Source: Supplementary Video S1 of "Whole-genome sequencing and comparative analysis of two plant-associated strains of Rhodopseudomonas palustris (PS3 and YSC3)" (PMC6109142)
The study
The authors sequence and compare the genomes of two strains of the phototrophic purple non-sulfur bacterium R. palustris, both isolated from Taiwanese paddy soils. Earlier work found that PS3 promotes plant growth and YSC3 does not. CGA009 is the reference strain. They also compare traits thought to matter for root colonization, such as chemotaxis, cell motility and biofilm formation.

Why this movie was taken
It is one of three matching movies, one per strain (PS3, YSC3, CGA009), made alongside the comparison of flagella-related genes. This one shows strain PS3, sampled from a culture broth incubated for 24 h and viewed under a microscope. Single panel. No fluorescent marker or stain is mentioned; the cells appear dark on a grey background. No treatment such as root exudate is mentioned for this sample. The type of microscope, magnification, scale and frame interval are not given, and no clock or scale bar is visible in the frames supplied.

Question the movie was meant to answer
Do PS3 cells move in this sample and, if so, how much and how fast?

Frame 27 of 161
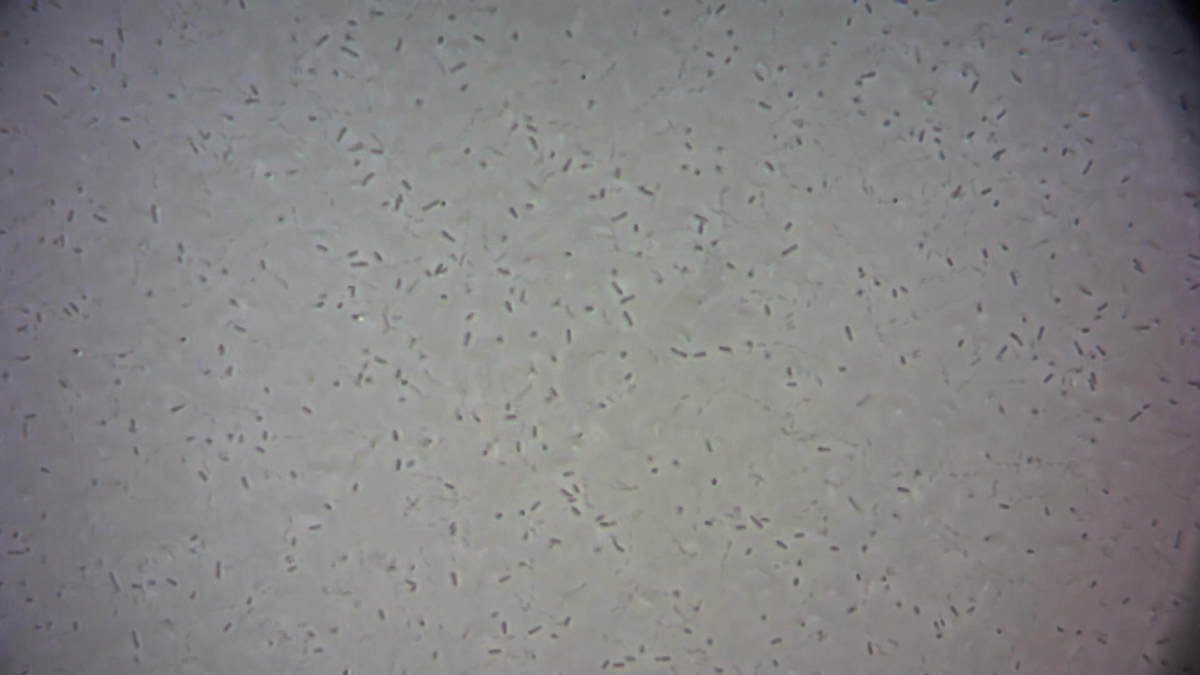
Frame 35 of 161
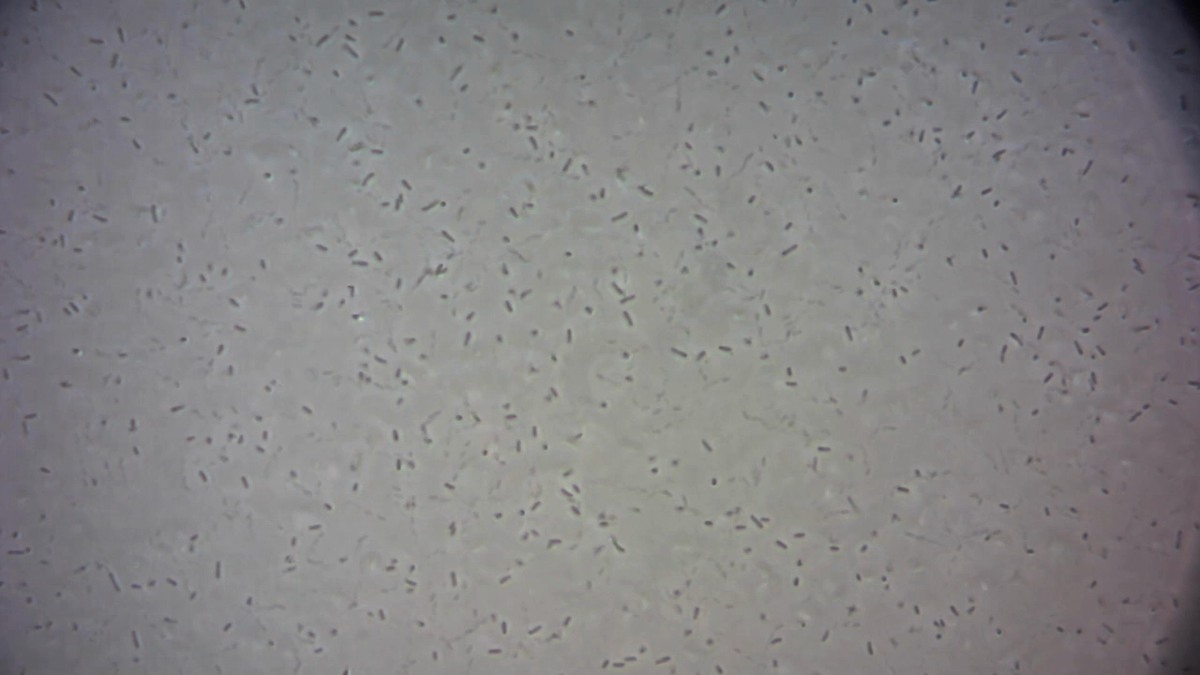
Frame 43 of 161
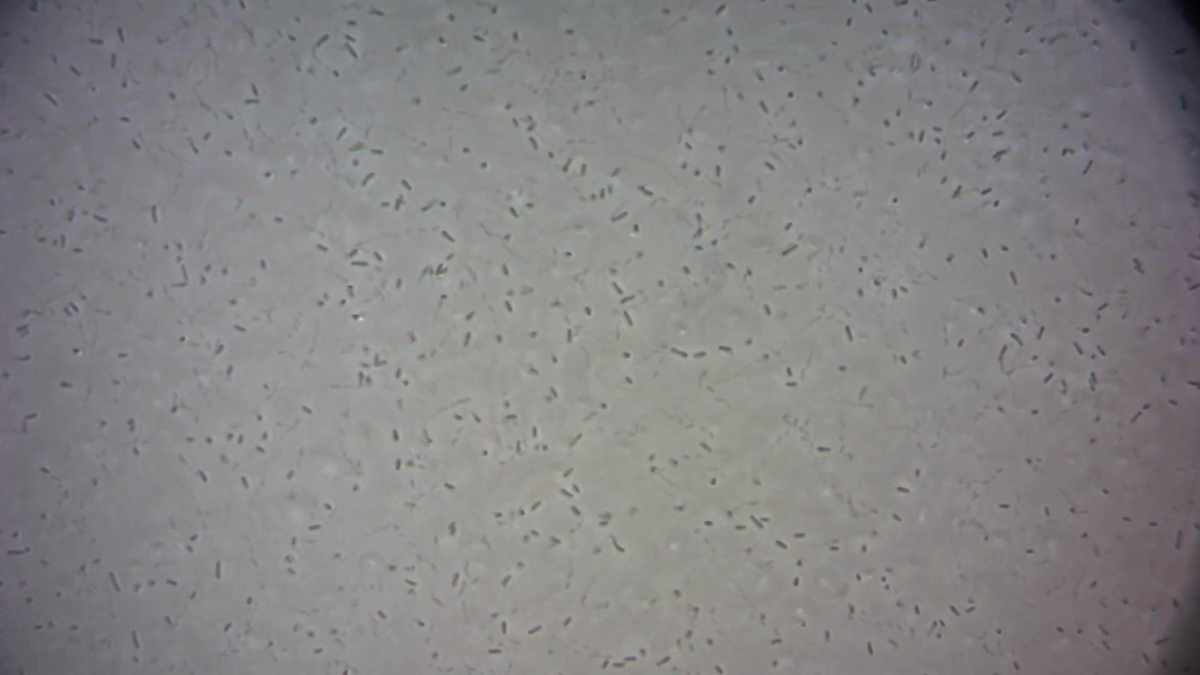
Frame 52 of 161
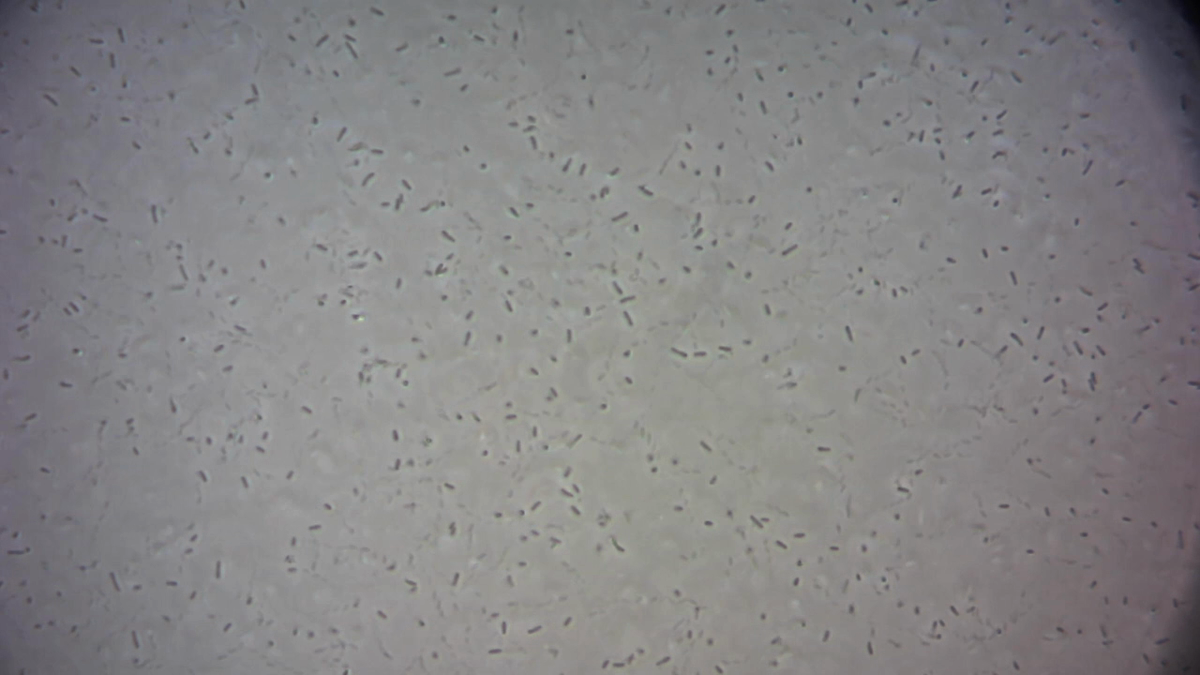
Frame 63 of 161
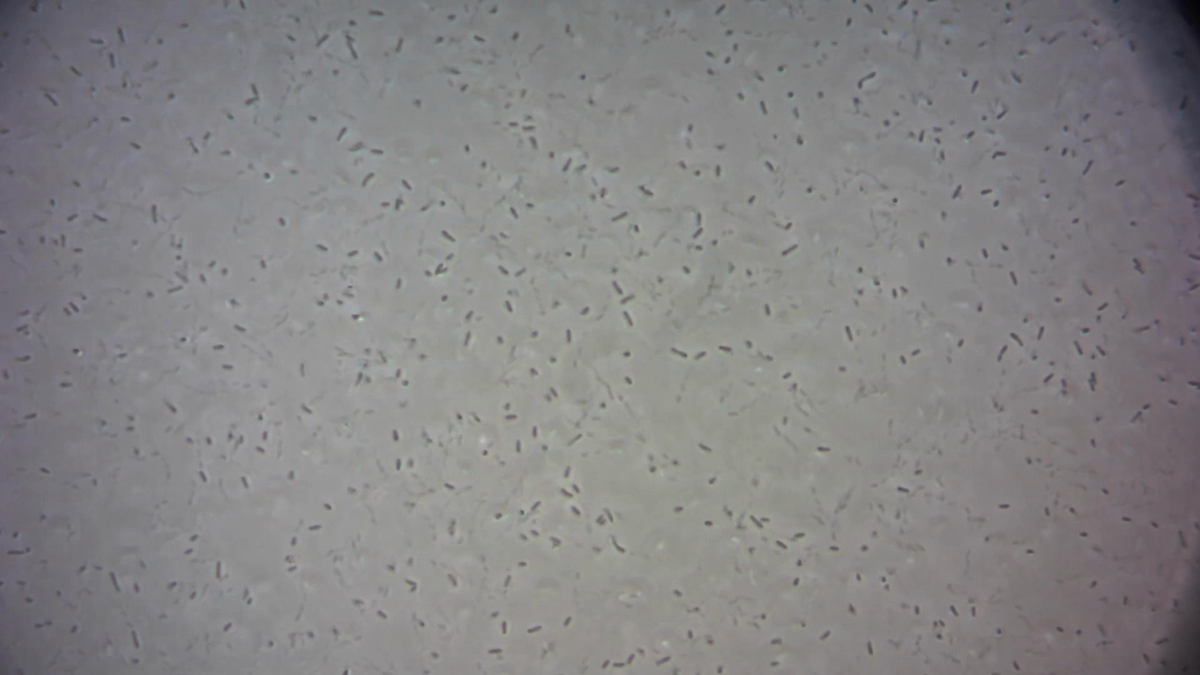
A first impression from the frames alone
A bare patch seems to gain held cells one after another beside a first settler. Seen: in the earliest close-ups this gap holds no sharp cell. A dark dot-like cell with a bright rim is distinct there by about frame 33, with a bright patch on the spot around frame 27, and it stays for most of the movie. A second small cell stands beside it from about frame 119, and a slanted rod lies next to both from about frame 141 to the end. The notes do not describe this site. Inference: the first cell may have landed end-on from above the focal plane, and later cells may have settled preferentially beside it, which would be the first step of a microcolony made by recruitment rather than growth. The time is probably too short for division. Chance settling, or cells already present but out of focus, could look the same.

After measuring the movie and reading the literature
No recruitment: the "second" cell was there first
A patch that seemed to collect bacteria one after another beside a first settler already held its supposed second cell in all 73 distinct images, and 55 new arrivals counted across the field settled no closer to held cells than chance predicts.

The claim is that a bare patch gained held bacteria in turn: a dot by frame 33, a second cell beside it from frame 119, a slanted rod from frame 141. That could be a microcolony beginning by recruitment. I found the patch and followed it through the 73 distinct images in the 161-frame file.

Only one of the three reported arrivals, the rod, is clearly new. The "second" cell is visible in 73 of 73 distinct images, without smoothing, and moves at most 1.4 px between them; empty patches measured the same way give a median of 2 images and never more than 41. It fades a little near frame 91 and is darker after 119. A change of tilt or height would do this, but that is inferred. The dot's contrast deepens from about -12 to -37 between frames 18 and 33, yet a moving bright blob with a dark edge lay beside and over that spot through frames 1-16, probably the same cell out of focus. One focal plane cannot separate settling from tipping. The rod settles at about frames 125-141. Spacing at the site, about 25-32 px, is not tighter than the field median of 20.1 px.

Across the field, 55 PS3 arrivals averaged 22.7 px from the nearest held cell, equal to the random expectation (p=0.49). Looser filters (62 and 67 arrivals) and a strict one (15) agree. Simulated attraction of 30% of arrivals is caught in 75-87% of runs. YSC3 gives the same null for 75 arrivals. CGA009 cannot be tested, because its field moves.

Two PS3 results lean the other way. Mean distance from an arrival to an earlier arrival is somewhat short (p=0.063 and 0.041), although the excess within 35 px is not significant (9 of 55 against 7.3 expected; 14 of 67 against 10.4) and YSC3 lacks it. Departures lie closer to held cells than chance in one of four filters (p=0.042) and nearly so in another (0.055). I tried several overlapping filters, so I claim neither as an effect, but a weak bias is not excluded.

The source paper uses the movies only to rank migration speed; its biofilm data are bulk. The nearest paper opened, PMC3196551, reports early non-random clustering in stream biofilms; PMC6420035 simulates preferential attachment. This movie adds no case: the reported order of events is mistaken.

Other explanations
1. Recruitment beside a first settler: about 4%. For: the dot sharpens before the rod arrives; the mild arrival-to-earlier-arrival trend above. Against: the middle cell is present in 73 of 73 images; no closeness to held cells in 55 arrivals or in YSC3's 75; no significant excess within 35 px.
2. Cells already present and out of focus: shown for presence of the second cell; likely for the dot (about 60%, inferred from the bright blob); unlikely for the rod, whose spot is near background for most of the time before frame 124.
3. Second cell left and was replaced at the same point: about 3%. For: it fades to -19.5 at frame 91 and is darker after 119. Against: never lost, largest step 1.4 px.
4. Global focus change or drift: about 2%. Against: drift at most 0.2 px, steady mean brightness; departures (42) occur beside arrivals (55). Small focus changes were not measured separately.
5. Repeated frames or compression: about 2%. For: 88 of 160 frame steps change little and swimmers leave ghost chains. Against: the cells persist over many distinct images.
6. Division of the dot: not supported; the second cell predates it and stays put.

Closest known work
PMC3196551 (opened), the nearest: primary cells from stream water on slides depart from uniform randomness within hours without reproduction, modelled as attraction to attached cells. Same question; differs in mixed community, flow and hours, with a positive result where ours is null.
PMC6420035 (opened): simulation of planktonic cells attaching preferentially to dense sites; no data on this organism.
PMC4472842 (opened): R. palustris flow-cell biofilms, confocal and model; the passages read concern growth and morphology, not single-cell arrivals.
PMC5856753 (not opened, search entry only): polar adhesion and microcolony shape in E. coli and P. aeruginosa.
Left as new: nothing positive; only a null for these two movies.

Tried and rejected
First onset map: 254 events, mostly poles of swinging cells judging by nearby dark pixels; replaced by tracks with an empty-site rule. A check returned no output; rerun in checks. Departures (time-reversed control) lie nearer to held cells than chance in some PS3 filters: p=0.24 (42), 0.18 (49), 0.042 (53), strict 0.055 (18); not in YSC3: p=0.60 (60), 0.36 (78), strict 0.67 (29). Strict YSC3 arrivals p=0.90 (42). The filters overlap, so no departure effect is claimed. CGA009 gave no long tracks. Viewing 12 strict arrivals: most are blank spots gaining a cell, but at least one spot held a cell at frame 1, was empty at 72 and filled again at 97, so some "arrivals" may be returns.

